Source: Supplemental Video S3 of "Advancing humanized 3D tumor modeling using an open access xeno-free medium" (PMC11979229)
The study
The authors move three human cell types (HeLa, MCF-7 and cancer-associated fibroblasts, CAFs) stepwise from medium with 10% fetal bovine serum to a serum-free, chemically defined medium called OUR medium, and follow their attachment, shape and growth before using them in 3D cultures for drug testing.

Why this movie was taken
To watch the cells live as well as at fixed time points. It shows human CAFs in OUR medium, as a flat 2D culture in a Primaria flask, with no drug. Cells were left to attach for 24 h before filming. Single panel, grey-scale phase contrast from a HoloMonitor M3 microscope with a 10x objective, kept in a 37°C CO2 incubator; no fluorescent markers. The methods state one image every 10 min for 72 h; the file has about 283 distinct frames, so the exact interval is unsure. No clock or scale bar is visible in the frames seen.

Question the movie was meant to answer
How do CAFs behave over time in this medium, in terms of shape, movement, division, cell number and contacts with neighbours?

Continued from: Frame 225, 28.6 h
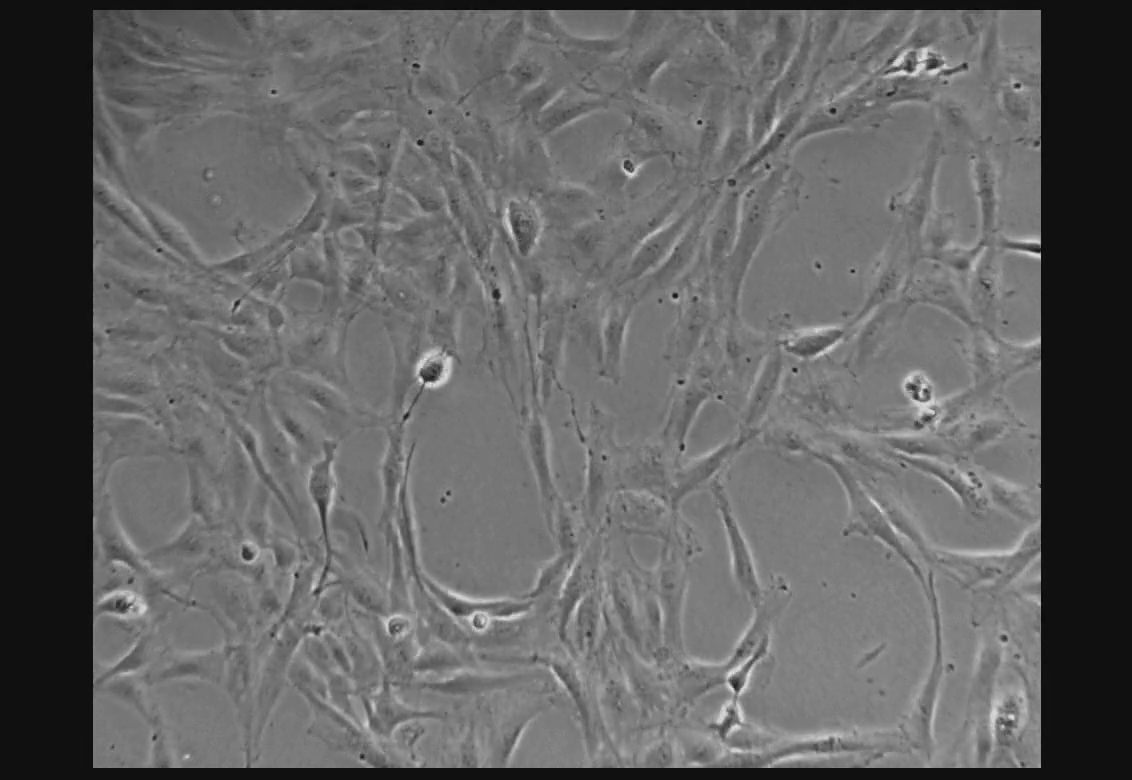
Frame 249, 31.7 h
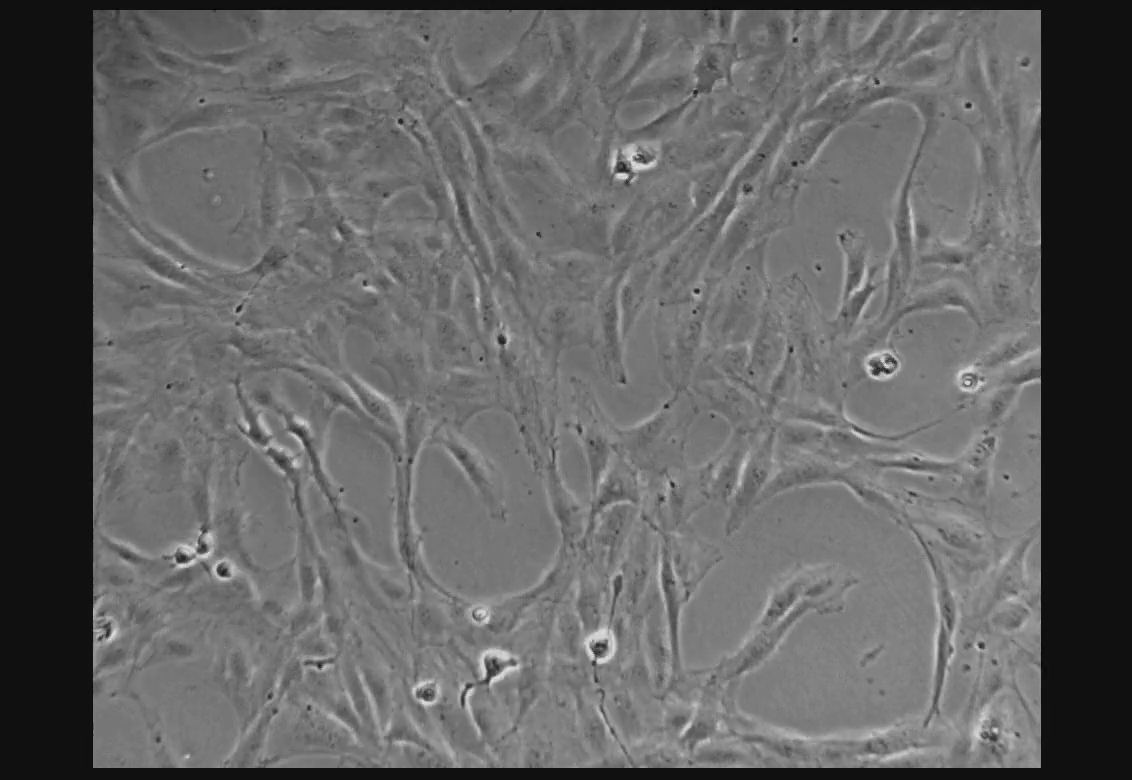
The CAFs use division to fill space: several cells round, split and respread on the edges of the gaps. Left of the large central gap, a thickened spindle at 28.6 h is a sphere on beaded threads at 28.7 h, two touching bodies at 29.0 h and two slim, flattening cells by 29.6 h. The bright cell on that gap's rim also divides: it is two bodies by 28.7 h, and by 29.5 h its daughters lie side by side with lamellae spreading into the opening. A cell on the far border of the larger lower gap rounds at 29.6 h and is a pair in line along the border by 29.9 h. Persistent, kinked processes suggest that old adhesions and retraction fibres anchor these cells through mitosis; in other cultured cells, such fibres orient the spindle and guide daughters back into the mother's footprint (PMC7614879).

In the lower gap, cells extend inward from the border, yet the strand crossing it releases after about 30 h, probably through lost adhesion under tension, so its upper part retracts and the lower part remains as a free tongue. The two persistent spheres separate and drift without spreading, consistent with poor attachment or death.

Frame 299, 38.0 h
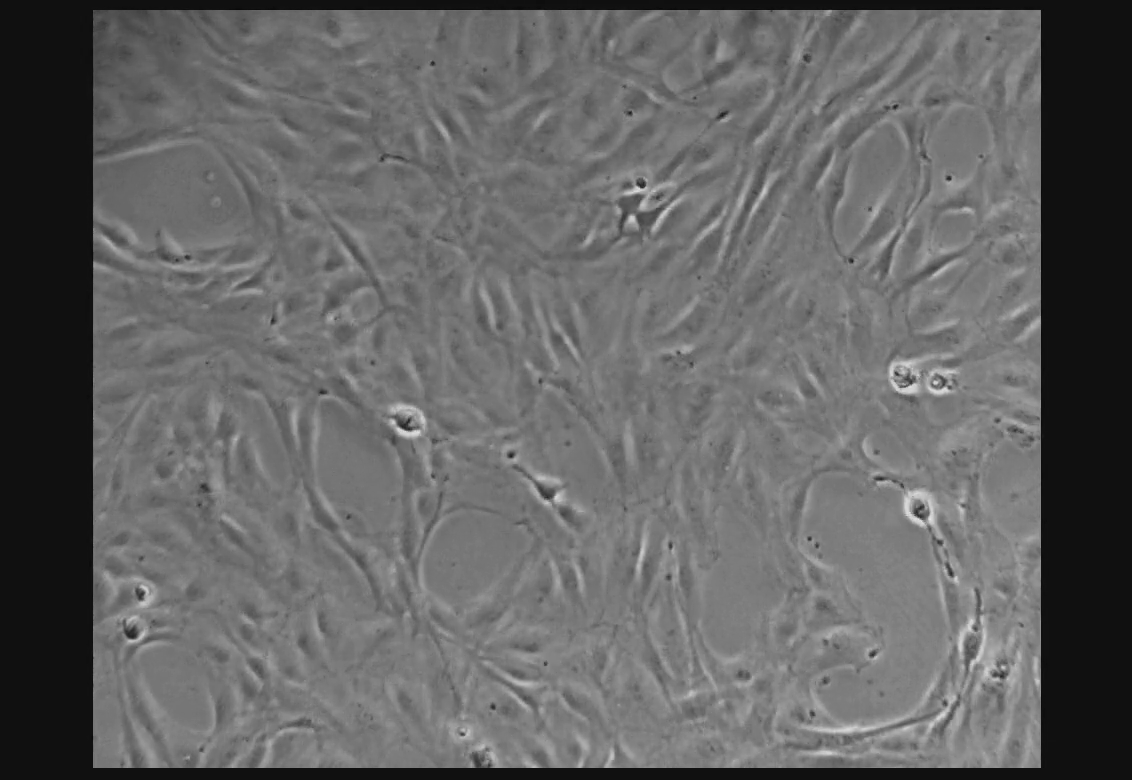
The CAFs are merging their net into a nearly continuous, locally aligned sheet, with division and spreading now outpacing the retraction that kept gaps open. In the centre, the V-shaped gap between two cords is covered by about 35 h, and the cords give way to shorter, closely packed spindles in parallel patches. In the large lower gap, the tongue of cells flattens between about 35 and 37 h into a thin, lobed sheet that covers much of its inner side; smooth-edged gaps still persist elsewhere.

Bright pairs keep appearing and going within about an hour. Those in the central strands at 33.8 and 34.9 h lie end to end along the strand, with a process at each outer end. Retraction fibres probably orient such divisions, helping daughters inherit the local alignment. At 38.0 h, rounded cells tethered on gap borders look mitotic, so crowding has not visibly stopped the cycle. The two persistent spheres have drifted together again, still unspread.

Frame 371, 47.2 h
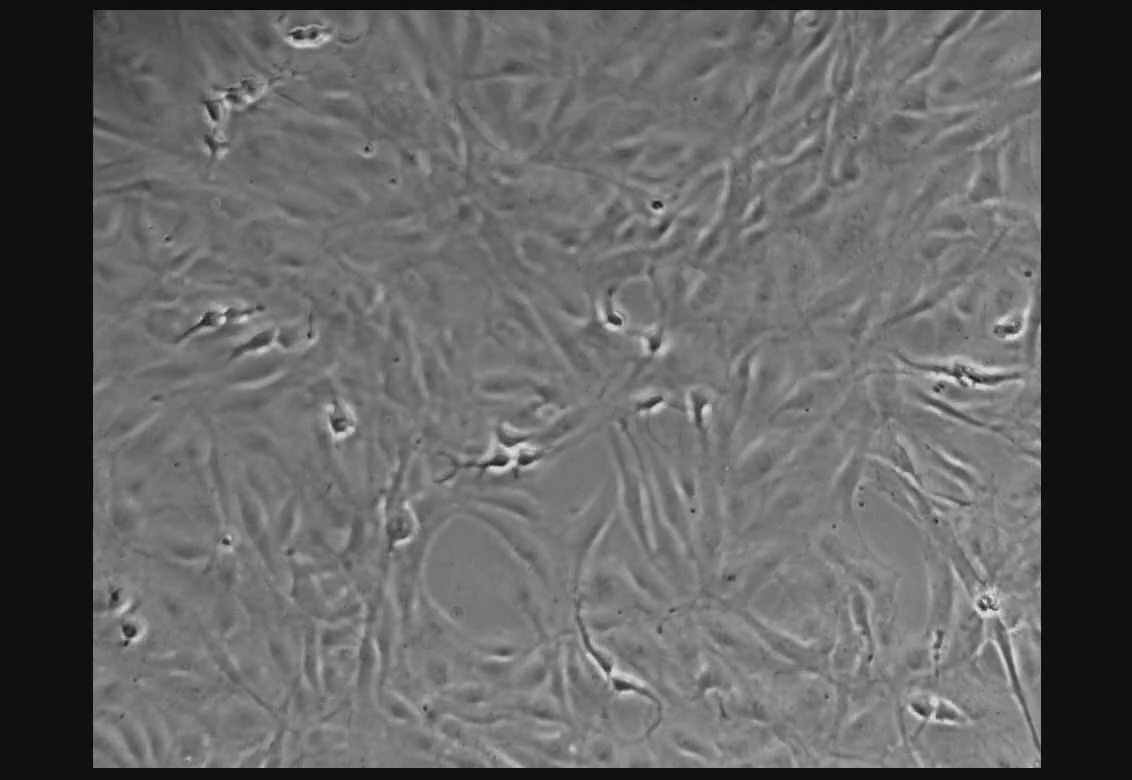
The CAFs have closed most remaining gaps and now form a nearly confluent sheet, through spreading and continued division. The two upper gap groups disappear by about 44 h. Beside the large lower gap, cells spread inward from the tongue side while spindles line the opposite border, shrinking the gap to a narrow sliver. Closure is not one-way: one round central gap persists, and a smooth triangular patch opens beside it by about 44.5 h. Bright, rounded cells gather at its edge only about an hour later, so their rounding did not start it, though it may have kept it open; the cords flanking the patch probably pulled apart.

Division shows no sign of stopping at this density. The tethered cell on the large gap's border is two bodies by 38.2 h and two spindles in line along the border by 38.6 h, and a neighbour on the same rim splits at 38.4 h. Many bright pairs are present at 47.2 h, one with its two bodies apart around a small clear space, as separating daughters would be.

I called the drifting sphere pair permanently unspread, but between 41 and 44 h one loses its round outline and its granular material stretches along a spindle; late attachment, or debris adhering to or taken up by a neighbour, could explain this.

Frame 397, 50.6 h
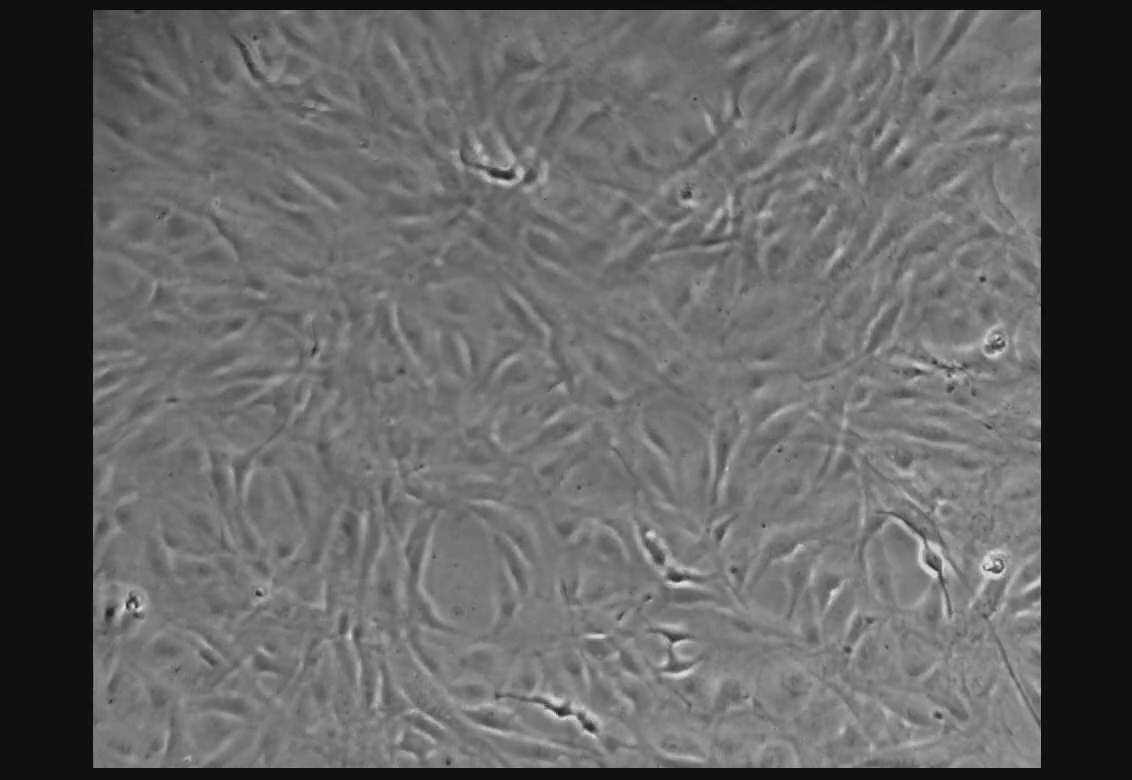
The CAFs are still cycling in a nearly closed sheet. Beside the narrow gap in the large lower opening, a single round cell at 48.4 h is two adjacent bodies by 48.5 h; they move apart by 49.4 h and have largely flattened by 50.0 h. Nearby, a thickened cell becomes a stacked pair at about 48.8 h, then slim spindles. This sequence fits mitotic rounding, cytokinesis and integrin-based respreading, at a pace like that of the sparse culture. New pairs at scattered sites suggest crowding has not yet imposed contact inhibition.

The triangular patch shrinks to a small oval by 49.5 h and is almost covered by 50.6 h, so its opening was temporary. The round central gap does not close: it becomes a smooth oval with spindles curved along its rim. The narrow lower gap also persists, and a cell on its rim has rounded on thin processes by 50.6 h. Tension along the rims probably holds both open.

The granular material on the spindle loses its bright halo and breaks into dark specks, favouring debris over late attachment. Two other granular spheres remain unspread.

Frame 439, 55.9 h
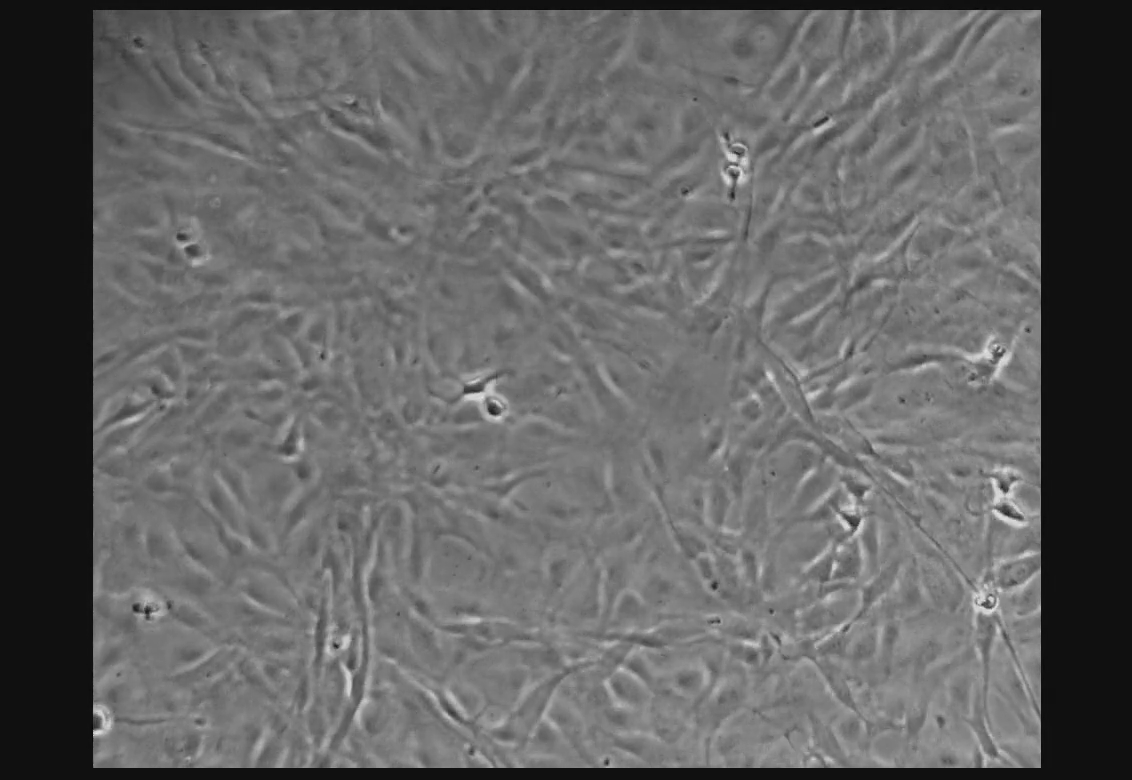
The CAFs have all but closed their last two large gaps and are reorganising the crowded sheet into long bundles. The central oval gap rounds and shrinks after about 52 h, after a cell on its rim rounds at 52.5 h and stretches out along it; only a faint outline is left at 55.9 h. The gap on the sparser side stays open until about 53 h. Beside it, a tethered cell rounds at 53.9 h and splits by 54.3 h, another at its base is a pair by 54.5 h, and a third just above rounds at 55.0 h and splits at 55.3 h. At least three divisions in under two hours therefore build a ladder of flattening daughters over the closing gap.

Beside that gap, spindles converging on one point at 51.4 h draw into a straight, thick cord by 54-55 h, with a thin tail reaching a granular sphere. Actomyosin tension and contact guidance probably align it, perhaps over other cells, though phase contrast cannot show layering.

Bright pairs still appear across the sheet, so closure has not visibly stopped the cycle. A spindle's tip now touches the other sphere, but neither sphere spreads.

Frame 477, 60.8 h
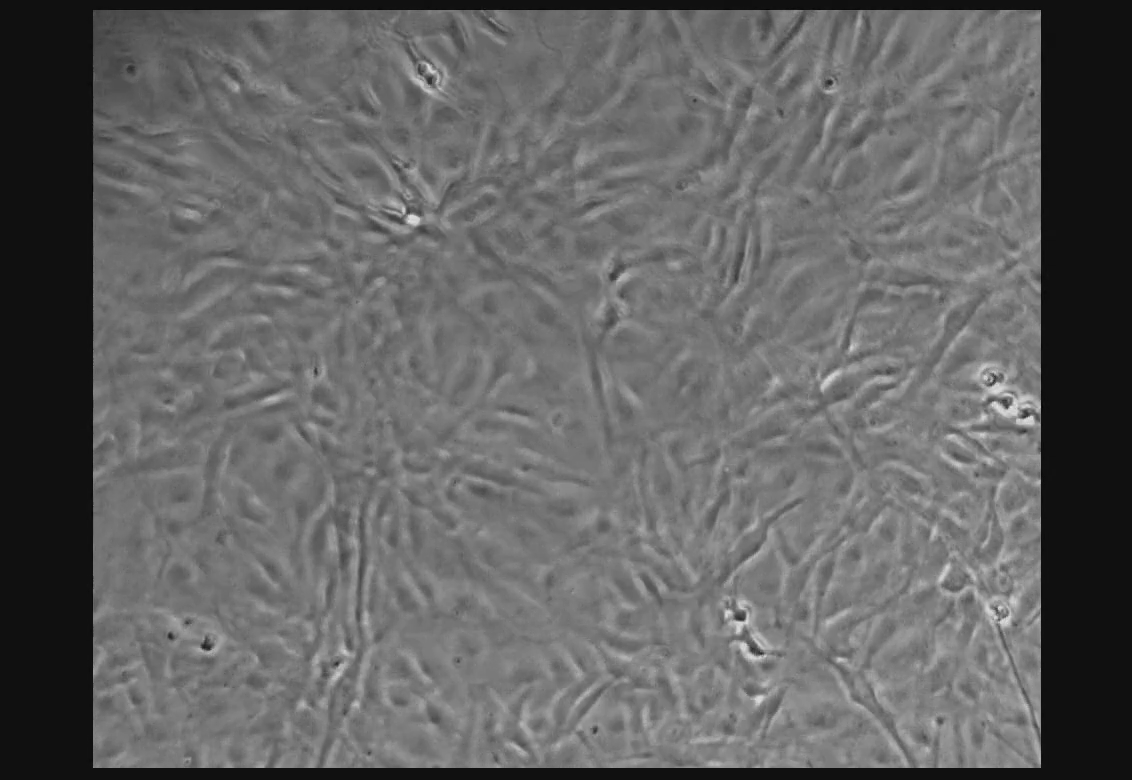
The CAFs are still dividing in a closed sheet while tension within it is redistributed, so their bundles are not permanent. The thick cord loses its body and its thin strand to the granular sphere fades between 59.1 and 60.8 h, leaving short, differently oriented spindles. The cord probably lost adhesion or tension, or neighbours intercalated. The parallel bundle on the opposite side persists, so tracts differ in stability. In the upper sheet, spindles increasingly converge on one point from about 58 h, and a cell rounds and splits beside it at 59.5 to 59.7 h. A very bright, compact spot sits at that point by 60.8 h; a local contractile focus is plausible, although the spot could also be a thickened or dying cell.

Near the centre, a tethered sphere at 59.4 h is two touching bodies by 59.6 h, and these separate and flatten as daughters by 60.8 h. Rounded cells are numerous around 57 h and fewer by 60 h, but new ones at 60.8 h argue against calling this growth arrest. The two granular spheres remain unspread.

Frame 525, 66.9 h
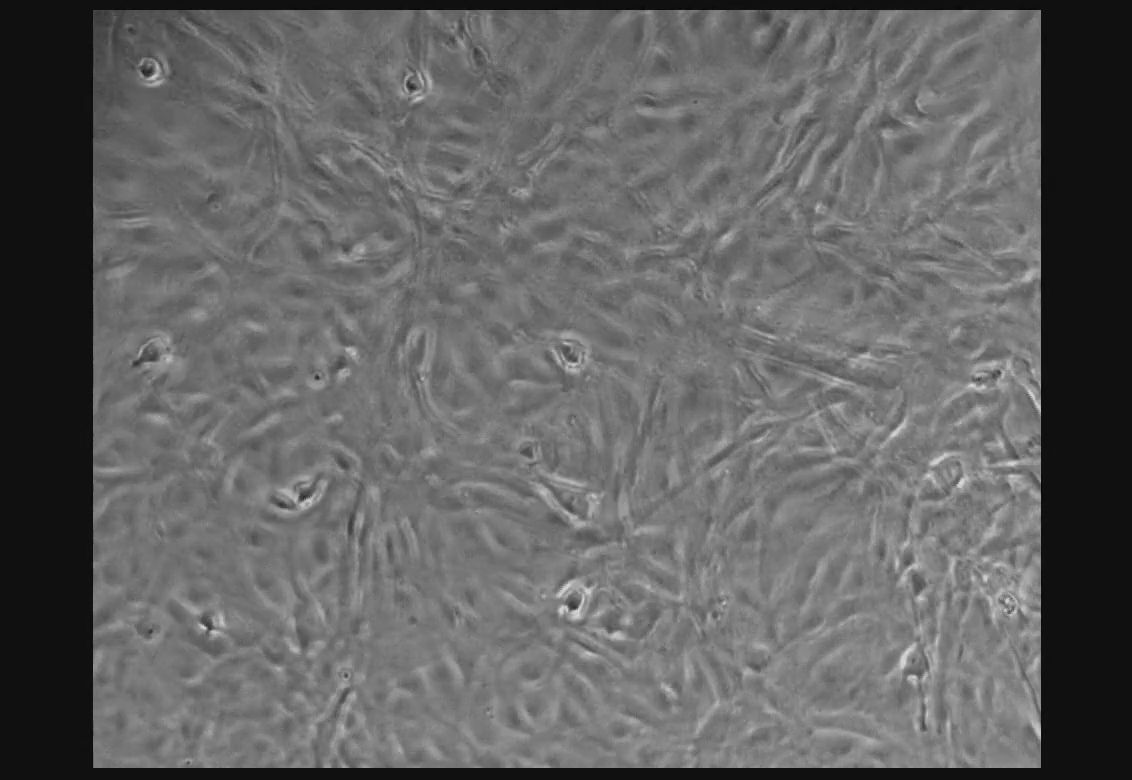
The CAFs are still dividing in a confluent sheet while they keep realigning, so neither crowding nor depletion of the medium has visibly arrested them. Rounded cells rise from a few at 61.8 h to many scattered singles and pairs at 63.8 h, then decline without disappearing. Below the centre, a cell that is a sphere at 65.7 h is two touching bodies by 66.1 h; these part and lose their bright outline by 66.8 h, as daughters would.

The very bright body at the upper convergence is gone by 61.8 h, but spindles still meet there and long strands extend from it by 65-66 h, supporting a lasting tension focus. On the sparser side, straight parallel strands form after 64.9 h and appear to cross differently oriented cells, suggesting overlap and probably contractile alignment. The older parallel bundle has thinned and shortened, so it was less stable than it looked. Neither granular sphere has clearly spread.

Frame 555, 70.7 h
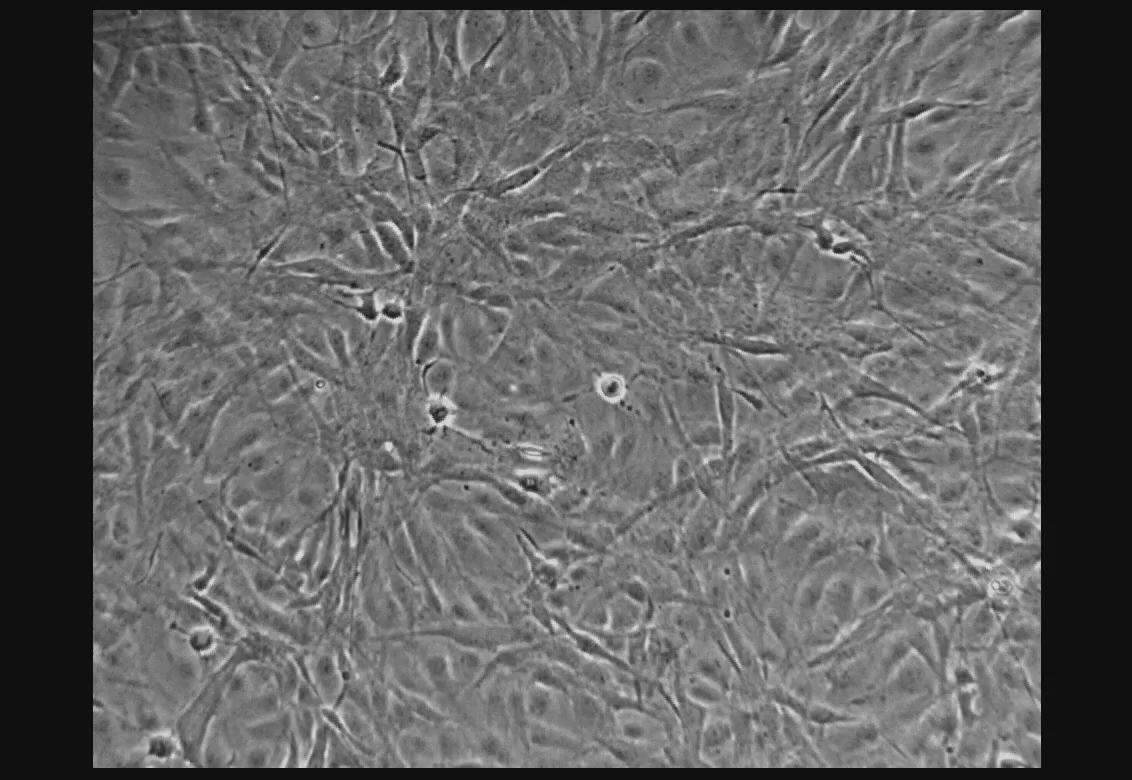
The CAFs are still dividing at confluence, but at least one rounded cell probably dies rather than respreading. On the sparser side, a sphere at 70.1 h is two touching bodies by 70.7 h. Beside the vertical bundle, one thickened cell at 69.4 h becomes a pair by 70.1 h and has flattened by 70.7 h. Such fast rounding, splitting and respreading implies that growth signals and integrin adhesion still support mitosis, with no visible contact inhibition.

By contrast, a sphere in the centre that rounds by 67.3 h keeps its smooth outline until 69.8 h, about two and a half hours, while a sphere beside it rounds at about the same time and splits by 67.8 h. The first then breaks up into dark specks at 70.0 to 70.1 h, and these scatter by 70.7 h. This suggests apoptotic fragmentation, perhaps after a stalled mitosis, though no death marker is present.

The straight strands on the sparser side fade by 68.8 h as others form, so tension keeps shifting, while the upper convergence persists. The suddenly crisp spindles and nuclei at 70.7 h reflect refocusing, not reshaping.

